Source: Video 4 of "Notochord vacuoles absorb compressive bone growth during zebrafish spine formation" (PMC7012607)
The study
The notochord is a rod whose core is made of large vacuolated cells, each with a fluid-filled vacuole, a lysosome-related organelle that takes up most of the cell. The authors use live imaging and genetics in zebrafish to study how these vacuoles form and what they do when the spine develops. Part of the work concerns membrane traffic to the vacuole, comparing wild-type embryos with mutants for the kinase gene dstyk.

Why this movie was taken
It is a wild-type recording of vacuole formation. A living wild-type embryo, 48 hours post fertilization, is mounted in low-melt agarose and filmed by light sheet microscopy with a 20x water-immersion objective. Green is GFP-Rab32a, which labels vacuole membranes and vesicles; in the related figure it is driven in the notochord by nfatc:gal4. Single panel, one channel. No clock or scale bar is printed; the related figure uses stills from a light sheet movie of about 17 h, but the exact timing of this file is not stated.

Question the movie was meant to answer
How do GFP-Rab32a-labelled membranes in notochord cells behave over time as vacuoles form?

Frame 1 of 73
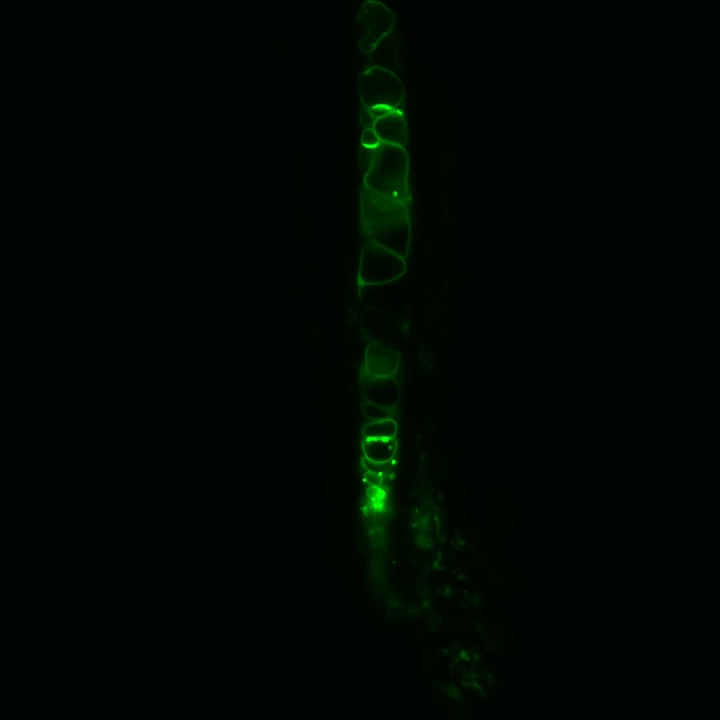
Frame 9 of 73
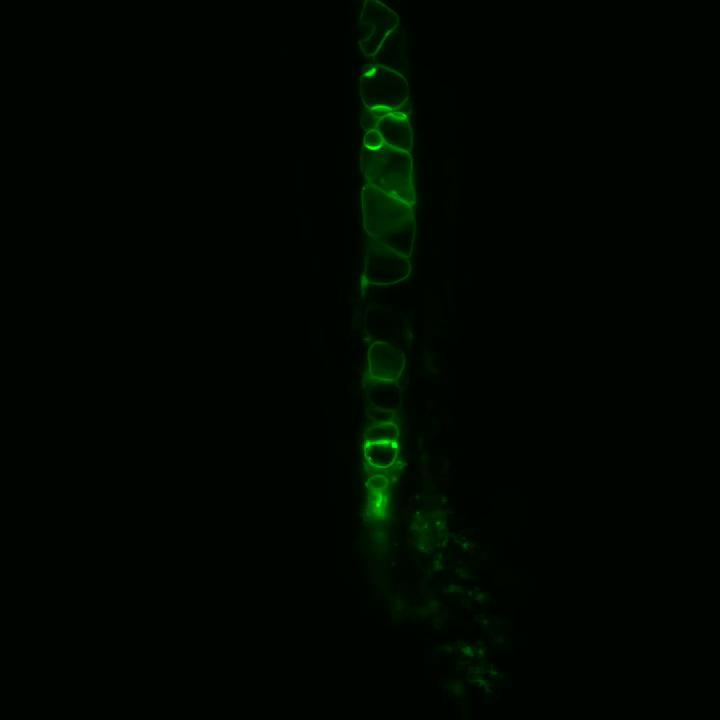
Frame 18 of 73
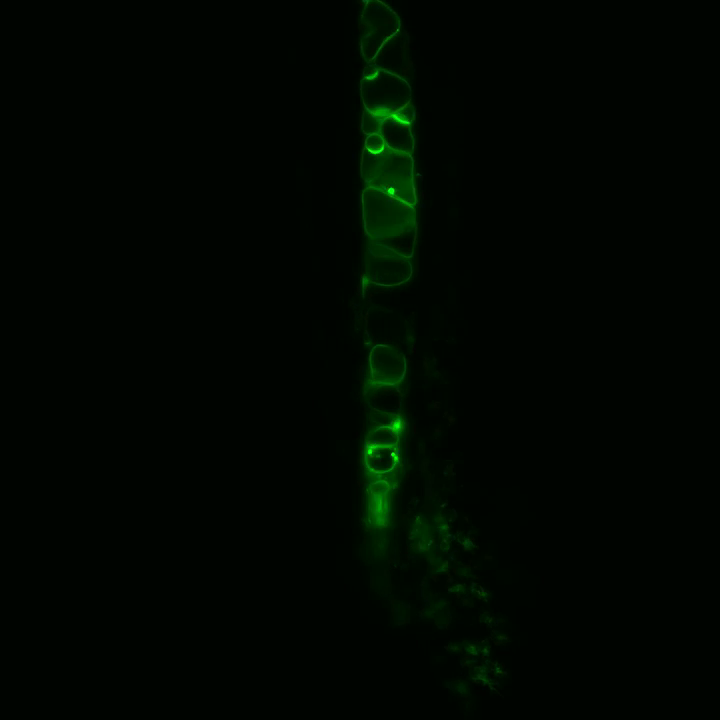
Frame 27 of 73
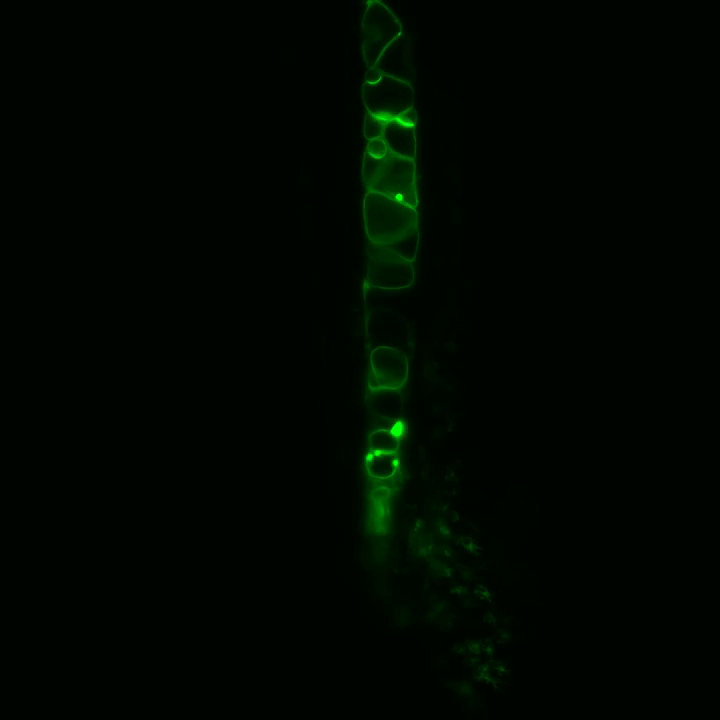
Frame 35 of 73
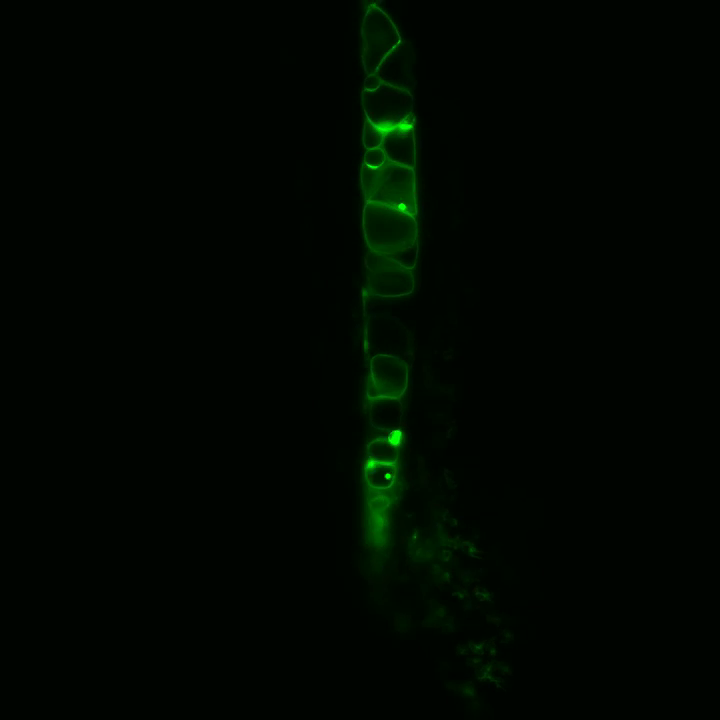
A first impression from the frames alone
A Rab32a crescent on the future fusion face fades, returns and fades again before the wall opens. Seen: a thick crescent occupies the face toward the later partner in frames 1-20, weakens in 22-27, gives way to an almost even ring in 30-32, returns on the same side in 35-41, and is thin by 43-45, just before the wall is lost by 49. Inference: Rab32a-rich membrane may be recruited repeatedly to a contact being prepared for fusion and depleted before opening. Reappearance on the same face fits a contact-linked domain better than random label turnover. Rotation or a cluster moving through the section could mimic it.

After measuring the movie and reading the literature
Bright fusion-site patch dips once before vacuoles merge
In one of seven vacuole contacts measured, a bright patch of Rab32a-labelled membrane vanished for a single image, came back, then faded just before the two compartments joined; the patch itself is already in the paper, and the single blink may only be the patch leaving the imaged slice.

The test that would settle this finding, summing the patch through depth, cannot be run, because the movie shows one plane. What follows concerns one contact.

In the wild-type notochord a small round compartment sits against a larger vacuole and later opens into it. Their shared face carries a Rab32a-bright crescent. The file holds 17 distinct images, each shown four or five times. The crescent's brightness above the opposite face is 125-164 through frame 18, then 84, 61, 4 (frame 30), 95, 58 and -7 (frame 43); the wall is open at frame 48. The opposite face stays near 100 from frame 9 on, and a count needing no ring fit agrees. So the dip and return are seen, but the gap is a single image.

Why it happens is untested. The small vacuole jumps relative to its neighbour at the gap, then lags, its lumen haze falls, and its outline goes from free to flattened. Local movement of the patch out of the section explains this and I put it first, at about 45%. Measurements also went against it: at that step the surroundings were among the most similar of the whole movie, and neighbouring contacts kept their brightness. The whole plane therefore did not shift. True loss and re-recruitment (about 30%) and a second arriving carrier (about 20%) stay open.

The idea that fading prepares opening does not generalise. The full sequence occurred in 1 of 7 contacts measured in three movies. One other contact lost its crescent but kept its wall through frame 65. Two dimmed and recovered without opening, one of them, a tail septum, swinging from 102 to 171 between successive images. A fourth fell late without opening. Single septa in Video 3 and in the mutant Video 5 stayed bright and closed for 19 and 31 images. Some of these may be walls between cells, and vesicles stick to the tail septum, so they are imperfect controls.

The source paper reports the main biology: a docking site bright for about two hours and fusion about two hours later. Figure 5C shows this same vacuole with a thick crescent, a shorter patch, none, then open. Figure 5 supplement 1 has no Rab32a. Rab enrichment at docked vacuoles is also known for yeast Ypt7. What is left as new is the one-image gap and return, at one contact.

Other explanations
(1) True loss and re-recruitment of Rab32a on the docked face: about 30%. For: the change is local, same face, headward control arc flat. Against: one image, one contact, coincident local motion.
(2) Two successive patches, the second a newly arrived carrier: about 20%. For: the f35-39 patch is shorter and differently shaped than the early arc; in the tail of the same movie bright vesicles at a septum come and go from image to image. Against: no approaching carrier resolved.
(3) Other, including display or fit error: about 5%; the flat headward arc, jittered fits and fit-free count argue against it.
Fade as a preparation for opening: counts are against a general rule. Of 6 other contacts measured, 0 opened clearly. One lost its crescent (224 at f9 to 65 at f43) but kept a wall to f65, faint at f69. Two dimmed and recovered with no opening: the lens contact, 248 -> 154 -> 255, and the tail septum, 208 -> 104, then 169, 102, 171, 111 ... 195, though vesicles stuck to it add to that signal. One fell late (255 to 188) with no opening seen. The two septa in Videos 3 and 5 stayed bright. Some of these may be walls between cells rather than docking sites, so they are imperfect controls.

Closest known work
PMC7012607 (opened): same embryo and same contact; already reports the Rab32a-bright docking site, its loss and the late fusion. Left as new: one image without the patch, then its return. PMC12324414 (opened): GFP-Ypt7 enriches at vertex domains of docked yeast vacuoles; same kind of Rab enrichment at a contact; different Rab and organism, in vitro; no fade and return in the passages read. PMC6981171 (opened): dstyk mutants, membrane-dye movies of notochord vacuole fusion; no contact-site Rab32a dynamics in the passages read. PMC12230059 (opened): review of plant and animal vacuole SNAREs; nothing on this in the passage found. PMC10659295 and PMC12716901 (search entries only): guard-cell vacuole fusion, not opened. Faraco 2017 on vacuolinos, cited by the source, was not returned by two searches, so not read.

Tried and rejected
Counting frames as independent samples: only 17 images. Bleaching or whole-field focus: rejected. Whole-plane shift at f26 -> 30: came out against, contrary to my first reading. Upper-window change at f30 -> 35 (0.950) as proof of a plane shift: too weak, as 0.949 occurs at f5 -> 9 without a dip. Simple in-plane rotation: not favoured, the ring total rises strongly from f30 to f35, though it was already low at f26. Fading as a predictor of opening: not supported over 6 other contacts. Hours from Figure 5C labels: labels and image steps disagree.

